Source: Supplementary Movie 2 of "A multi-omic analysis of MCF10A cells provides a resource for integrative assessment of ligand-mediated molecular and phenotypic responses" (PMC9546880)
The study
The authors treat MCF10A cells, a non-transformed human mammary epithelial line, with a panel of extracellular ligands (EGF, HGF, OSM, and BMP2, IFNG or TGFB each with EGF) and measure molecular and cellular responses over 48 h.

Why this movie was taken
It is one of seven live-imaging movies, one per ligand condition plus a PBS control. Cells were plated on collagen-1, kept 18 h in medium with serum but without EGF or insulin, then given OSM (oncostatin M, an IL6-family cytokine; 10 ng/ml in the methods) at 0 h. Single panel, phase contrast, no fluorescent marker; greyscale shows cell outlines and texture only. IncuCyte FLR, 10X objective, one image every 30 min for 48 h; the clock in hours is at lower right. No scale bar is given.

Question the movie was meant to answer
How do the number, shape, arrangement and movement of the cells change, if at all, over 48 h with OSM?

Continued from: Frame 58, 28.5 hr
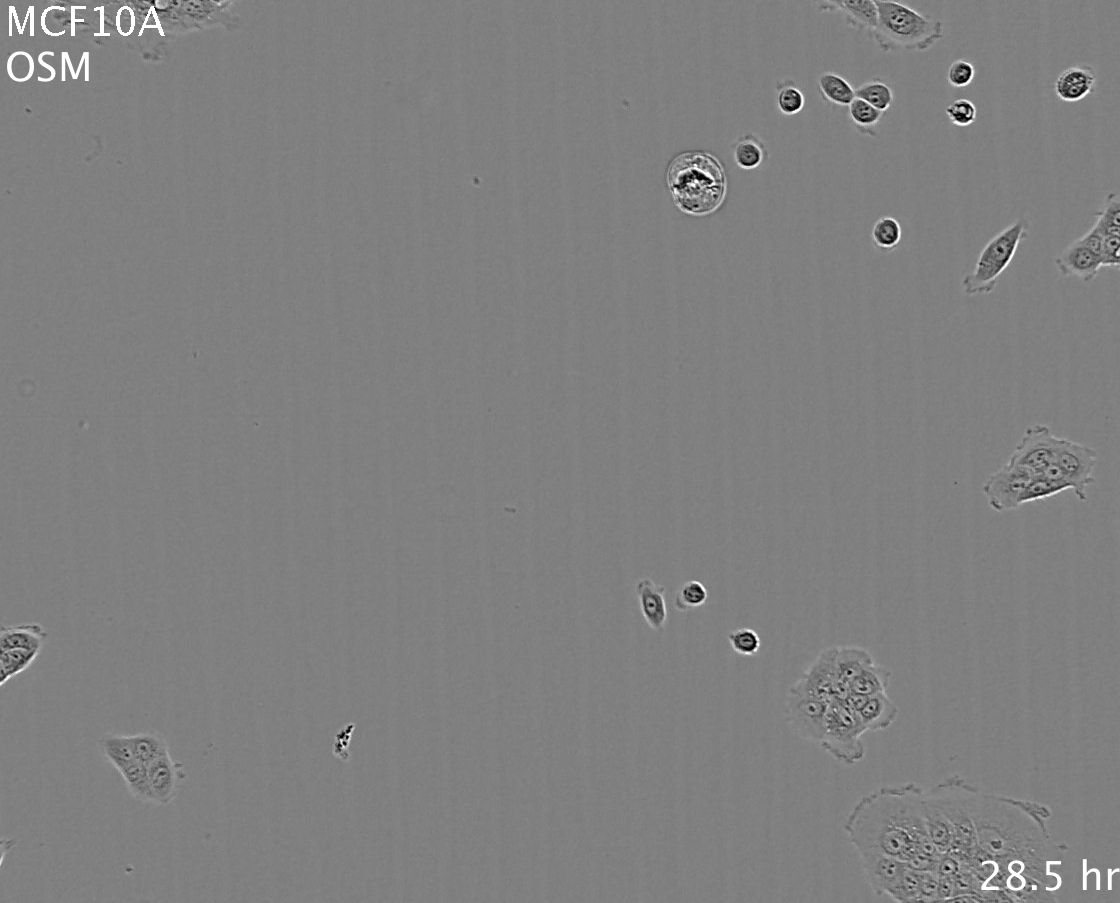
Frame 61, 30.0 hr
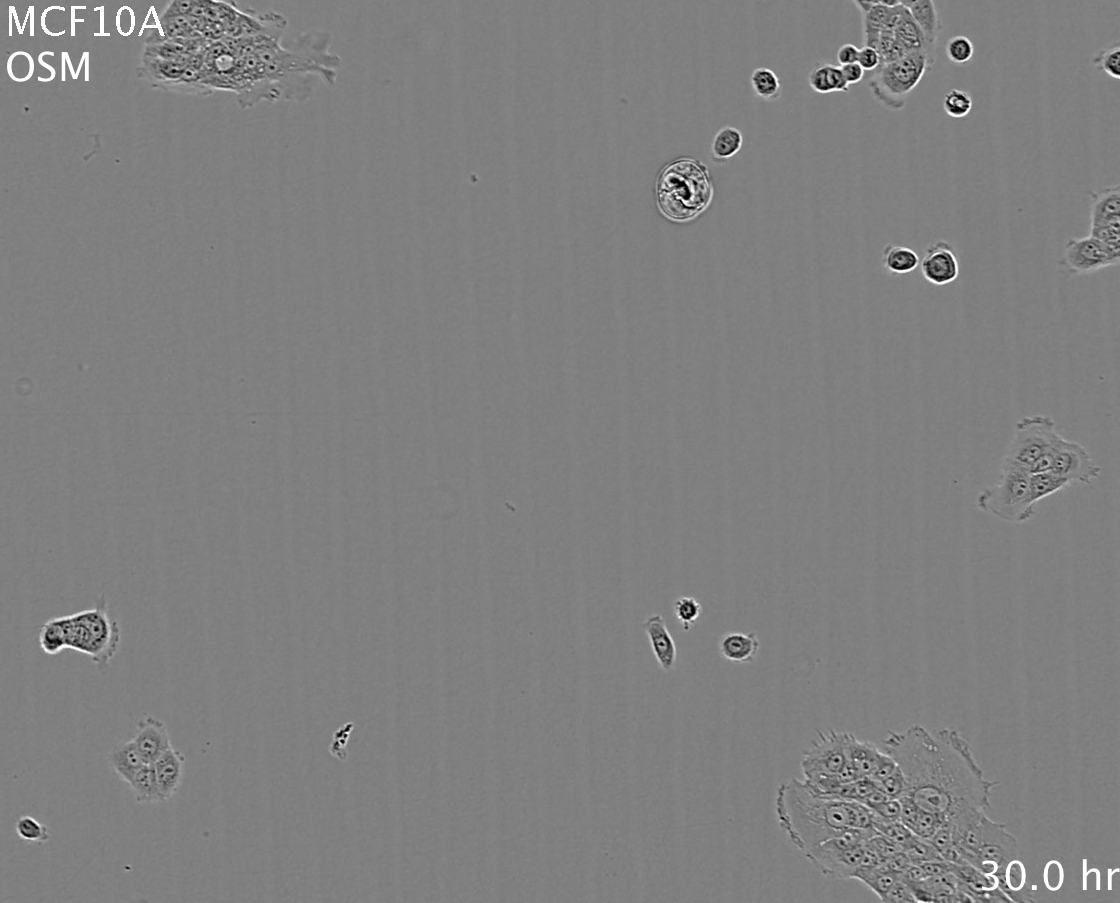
Epithelial cohesion now overcomes separation: the lower group and the broad sheet touch at 29 h, join by 29.5 h and share a continuous, tightly packed boundary by 30 h. Such fast fusion probably means new cadherin contacts replace protrusion where the edges meet, while free edges stay ruffled. Spiky processes on the merged group's outer edge at 30 h are probably retraction fibres, left as cells are pulled inward.

Division also resumes. A round cell on the left knot gives two small daughters by 29.5 h, and at least one stays attached at 30 h. The upper trio meets an incoming group and becomes four or five small round bodies, so at least one probably divided. Their rounding shows that contact alone does not ensure spreading, weakening my earlier link.

The spindle cell rounds by 29 h without dividing and approaches a single that blebs then smooths, so blebbing here is not necessarily death. Another cohesive sheet enters at upper left, adding cells by migration.

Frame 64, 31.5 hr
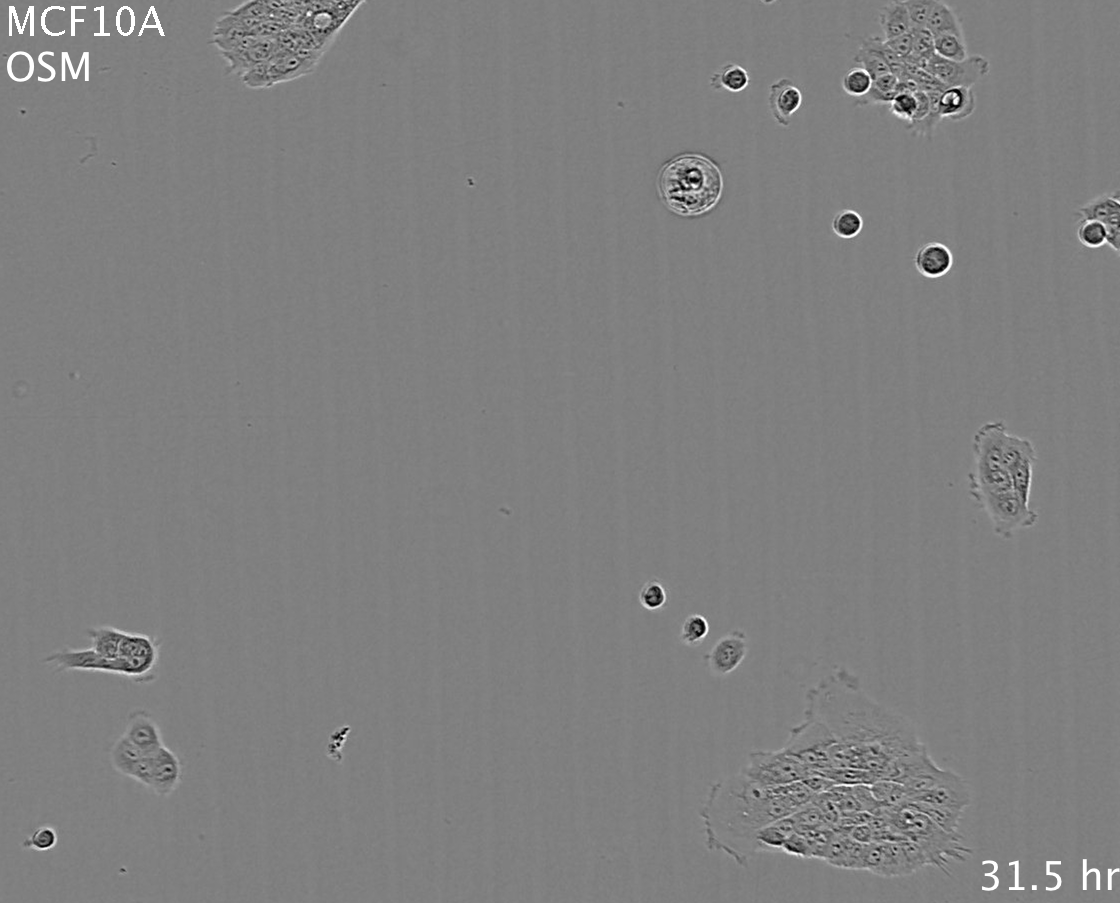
The cohesive groups now travel as units. The merged lower sheet crawls farther into view, and a large flat cell from the original broad sheet extends its ruffled lamella beside and over the front that was spiky at 30 h, while fibres trail at the lower right side by 31.5 h. The junction formed at 29.5 h therefore holds under traction, probably through cadherin-coupled actomyosin. The upper-left sheet draws out a narrow protrusion by 31 h, then replaces it with a smooth, taut edge, suggesting contraction.

The upper group absorbs most of the small bodies and the bright-vacuolated single, so contact can still recruit rounded cells, though some members stay round. Division probably continues in both: a member of the upper group is large and round at 31 h, as if in mitosis, and a cell on the merged sheet's lower edge is round at 31 h and gone by 31.5 h, with compact elongated cells in its place, but I cannot resolve daughters in either.

Singles remain unstable. The upper-right pair touches at 30.5 h, parts by 31 h, and both cells are round by 31.5 h; the larger may be entering mitosis or just losing adhesion. The left knot stretches into long tails without scattering.

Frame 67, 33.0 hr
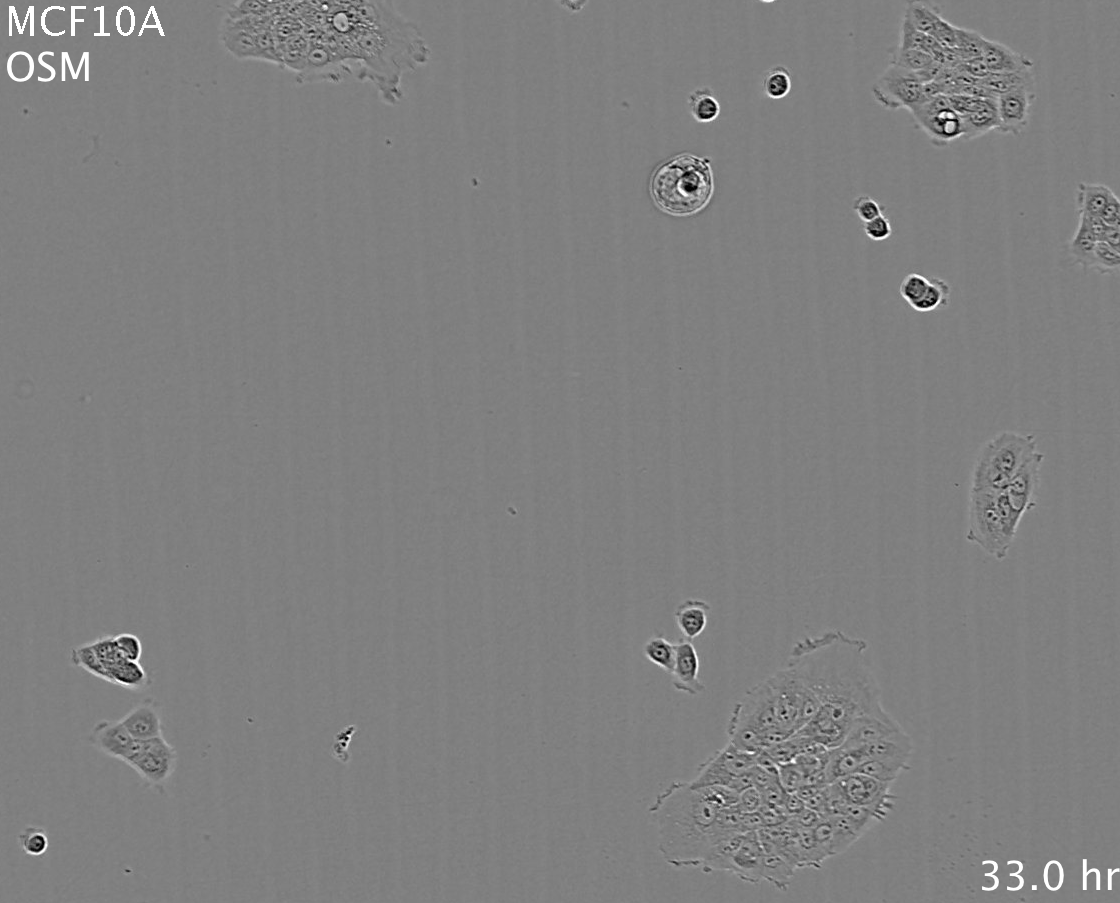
The two rounded upper-right singles were in mitosis rather than losing adhesion, which settles the question left at 31.5 h. The larger splits by 32 h and the smaller by 32.5 h. Both sister pairs are still touching at 33 h, and one has begun to ruffle. Divisions this late fit continued cycling under OSM without added EGF, though only the control can test that. The left knot retracts its tails, compacts by 32.5 h and shows two round cells at its edge by 33 h, probably new daughters.

Groups reabsorb rounded cells quickly. The upper group becomes flat by 32.5 h, its bright-vacuolated member included, and the right-edge group does the same. Renewed integrin adhesion and cadherin contacts probably drive this flattening, so rounding inside groups was temporary. The lower singles also gather into a loose trio.

The merged sheet turns and shifts left, with ruffled leaders above and at left and retraction fibres at its right rear, yet does not tear. The upper-left sheet replaces its taut edge with a broad lamella, so contraction gives way to protrusion.

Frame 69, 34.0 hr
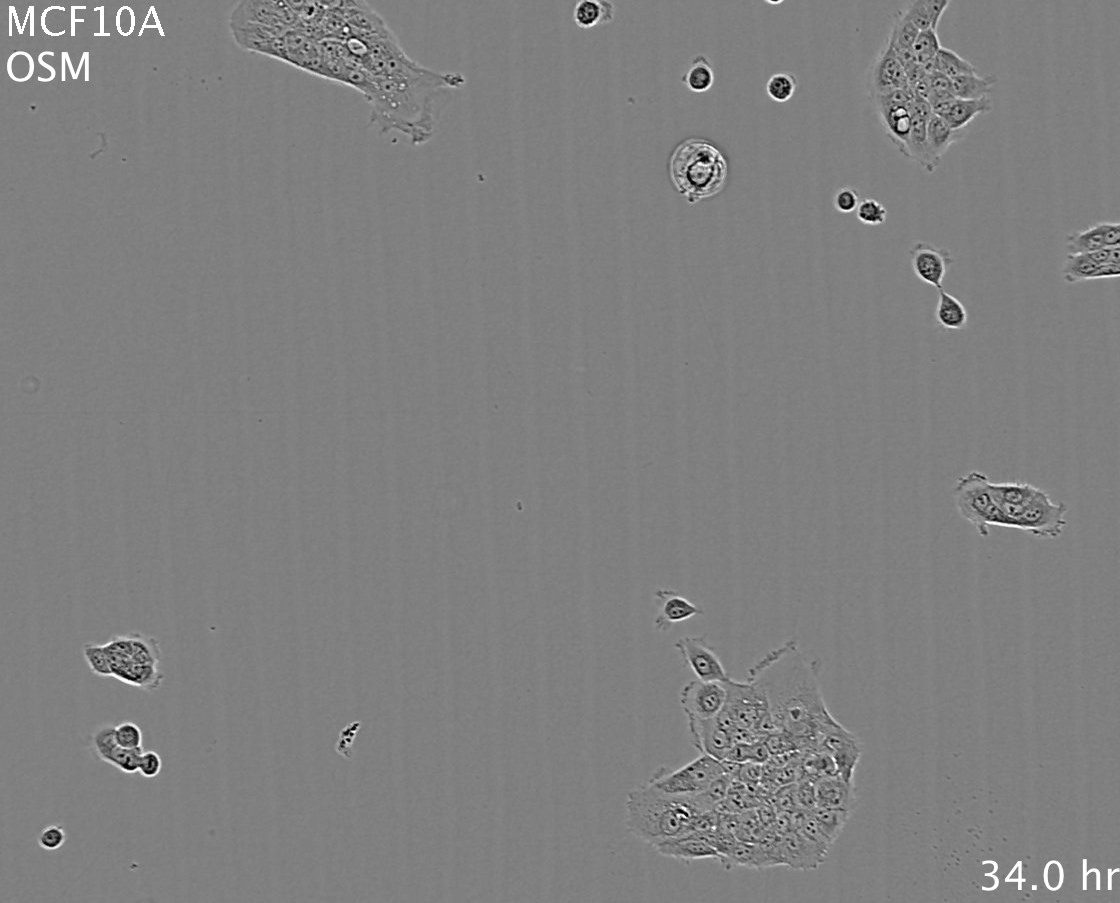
The sister pairs now show adhesion and traction competing straight after division. The larger sisters spread ruffled lamellae at opposite ends by 33.5 h, then pull into teardrops joined by a thin bridge by 34 h, either a stretched adhesion or a remnant of cytokinesis. The smaller sisters part and come close again but stay round, so integrin spreading differs even between cells that divided within half an hour of each other.

Joining the sheet continues: two of the loose trio dock on the merged sheet by 33.5 h and are held at its edge by 34 h, while the third stays apart. Inside the sheet, one cell is rounded at 33.5 h and gone by 34 h, probably a division, though I cannot firmly identify daughters. The sheet also retracts much of its lamella.

The left knot reabsorbs its round cells, whereas the flat group below it contracts and shows two round cells. The right-hand group compacts, then re-extends along a new axis, probably through shifting Rac protrusion and actomyosin tension.

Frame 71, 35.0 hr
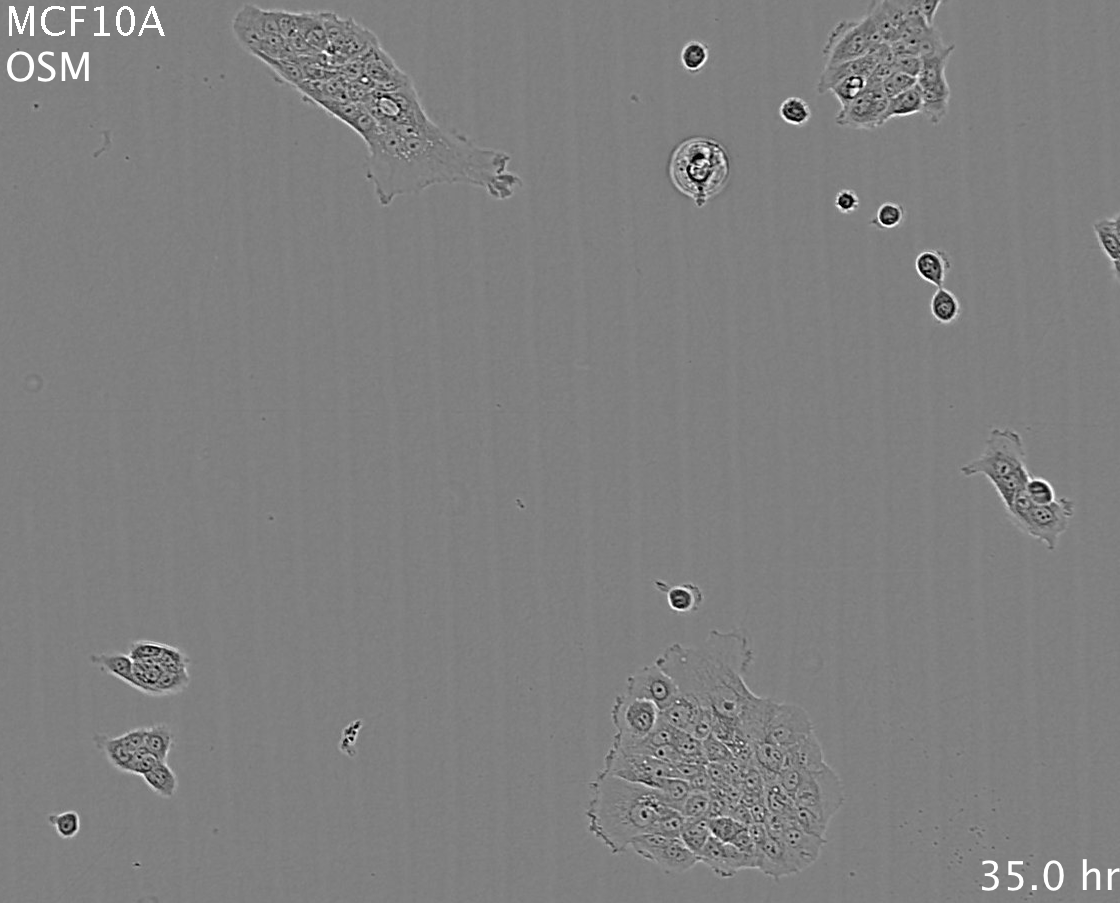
Recruitment into the merged sheet is now completed: the two cells docked at its edge at 34 h are drawn in by 34.5 h and become flat, ruffled margin cells by 35 h. The sheet itself changes from an irregular outline to a broad disc with lamellae along much of its rim, so the earlier retraction was temporary. Protrusion in many directions, probably Rac-driven, would favour spreading over directed travel. The third single fails to join and rounds up.

The upper-left sheet instead keeps a direction: its rear comes into view as it stretches into a cohesive train behind a broad lamella. The right-hand group elongates while one member rounds within half an hour, and a dark bar across it is probably a metaphase plate, so division can proceed without breaking the group.

The lower-left group reabsorbs its two round bodies and flattens, now with at least five nuclei in place of the four seen at 33.5 h, so the rounding probably included a division whose daughters stayed in the group. The larger sisters lose most of their lamellae and draw closer on their persistent bridge, as if contraction now outweighs traction; the smaller sisters separate and stay round.

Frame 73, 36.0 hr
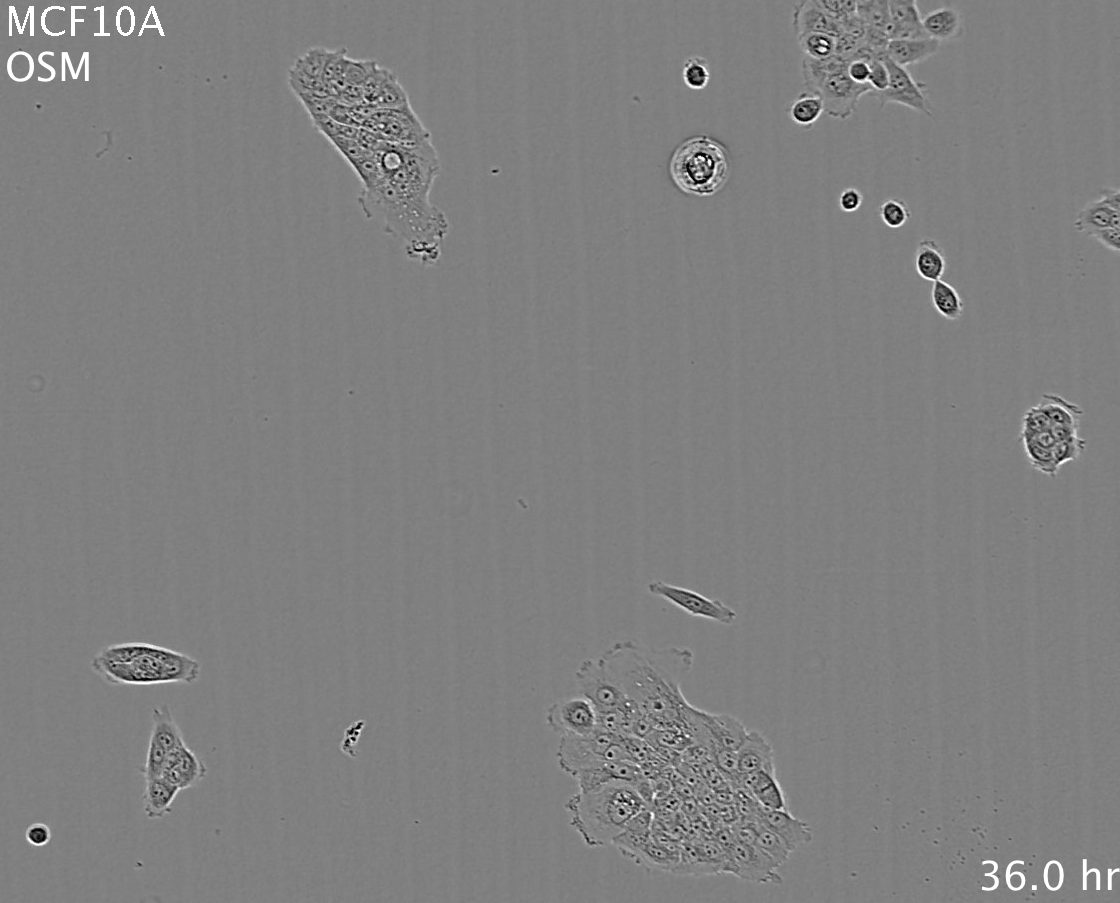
Division inside a cohesive group is supported at right: the cell with the probable metaphase plate is gone as a round body by 35.5 h, and by 36 h the group is a compact rosette of about six cells. Its daughters therefore probably respread and rejoined within half an hour, with neighbour adhesion holding the group together.

The upper-left sheet pulls in its broad lamella and turns its front, shortening without tearing, so contraction now outweighs protrusion. The left knot packs into a smooth lens with a taut edge, probably under shared actomyosin tension, while the group below it compacts, then elongates. The merged sheet keeps its ruffled rim as it shifts left.

Near it, the rounded single respreads into a long spindle by 35.5 h without dividing, so its rounding at 35 h was temporary. The upper group loosens at its edge, where one cell is contracted at 35.5 h and a small round body lies against a second small dark one at 36 h, perhaps two daughters, as a ruffling single closes on the group. The larger sisters stay bridged; the smaller remain round.

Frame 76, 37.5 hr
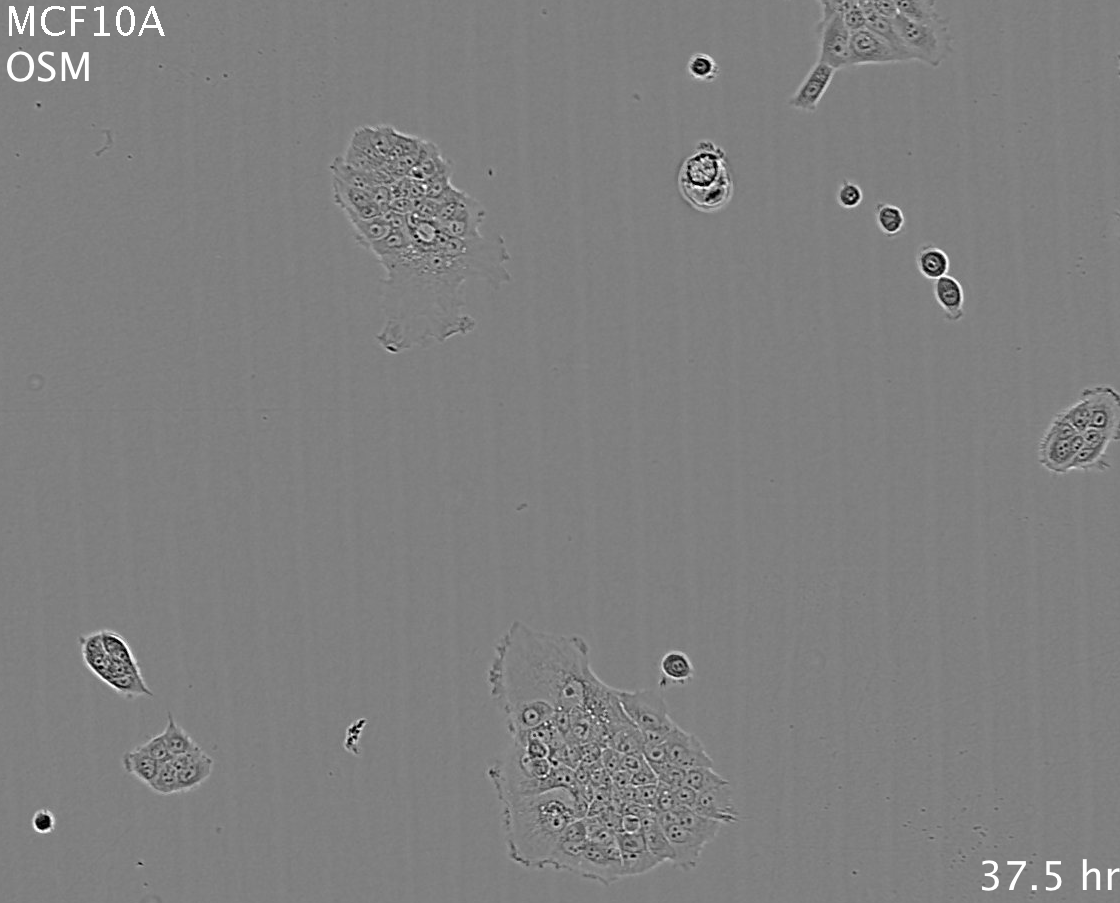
The sheets keep protruding and dividing at once. In the merged sheet, the round cell at its left margin condenses by 36.5 h and becomes two small round bodies by 37 h, which are less distinct among their neighbours by 37.5 h. This is very probably a mitosis whose daughters stay in the sheet, as neighbour contacts would favour. Meanwhile the sheet crawls left behind an enlarged lamella, with a concave, probably tensed edge beside it.

The upper-left sheet stays narrow until 36.5 h, then its front fans out within an hour into a very thin lamella as the body follows. Such rapid alternation with its earlier contraction suggests Rac-driven protrusion and actomyosin tension taking turns, not growth. The right-hand rosette flattens likewise.

The single near the upper group docks by 36.5 h and is drawn into a spindle as the group recedes, so the contact bears load. The spindle near the merged sheet rounds again by 37 h, undivided and unjoined. The larger sisters move closer; one smaller sister blebs at 37 h, then smooths.

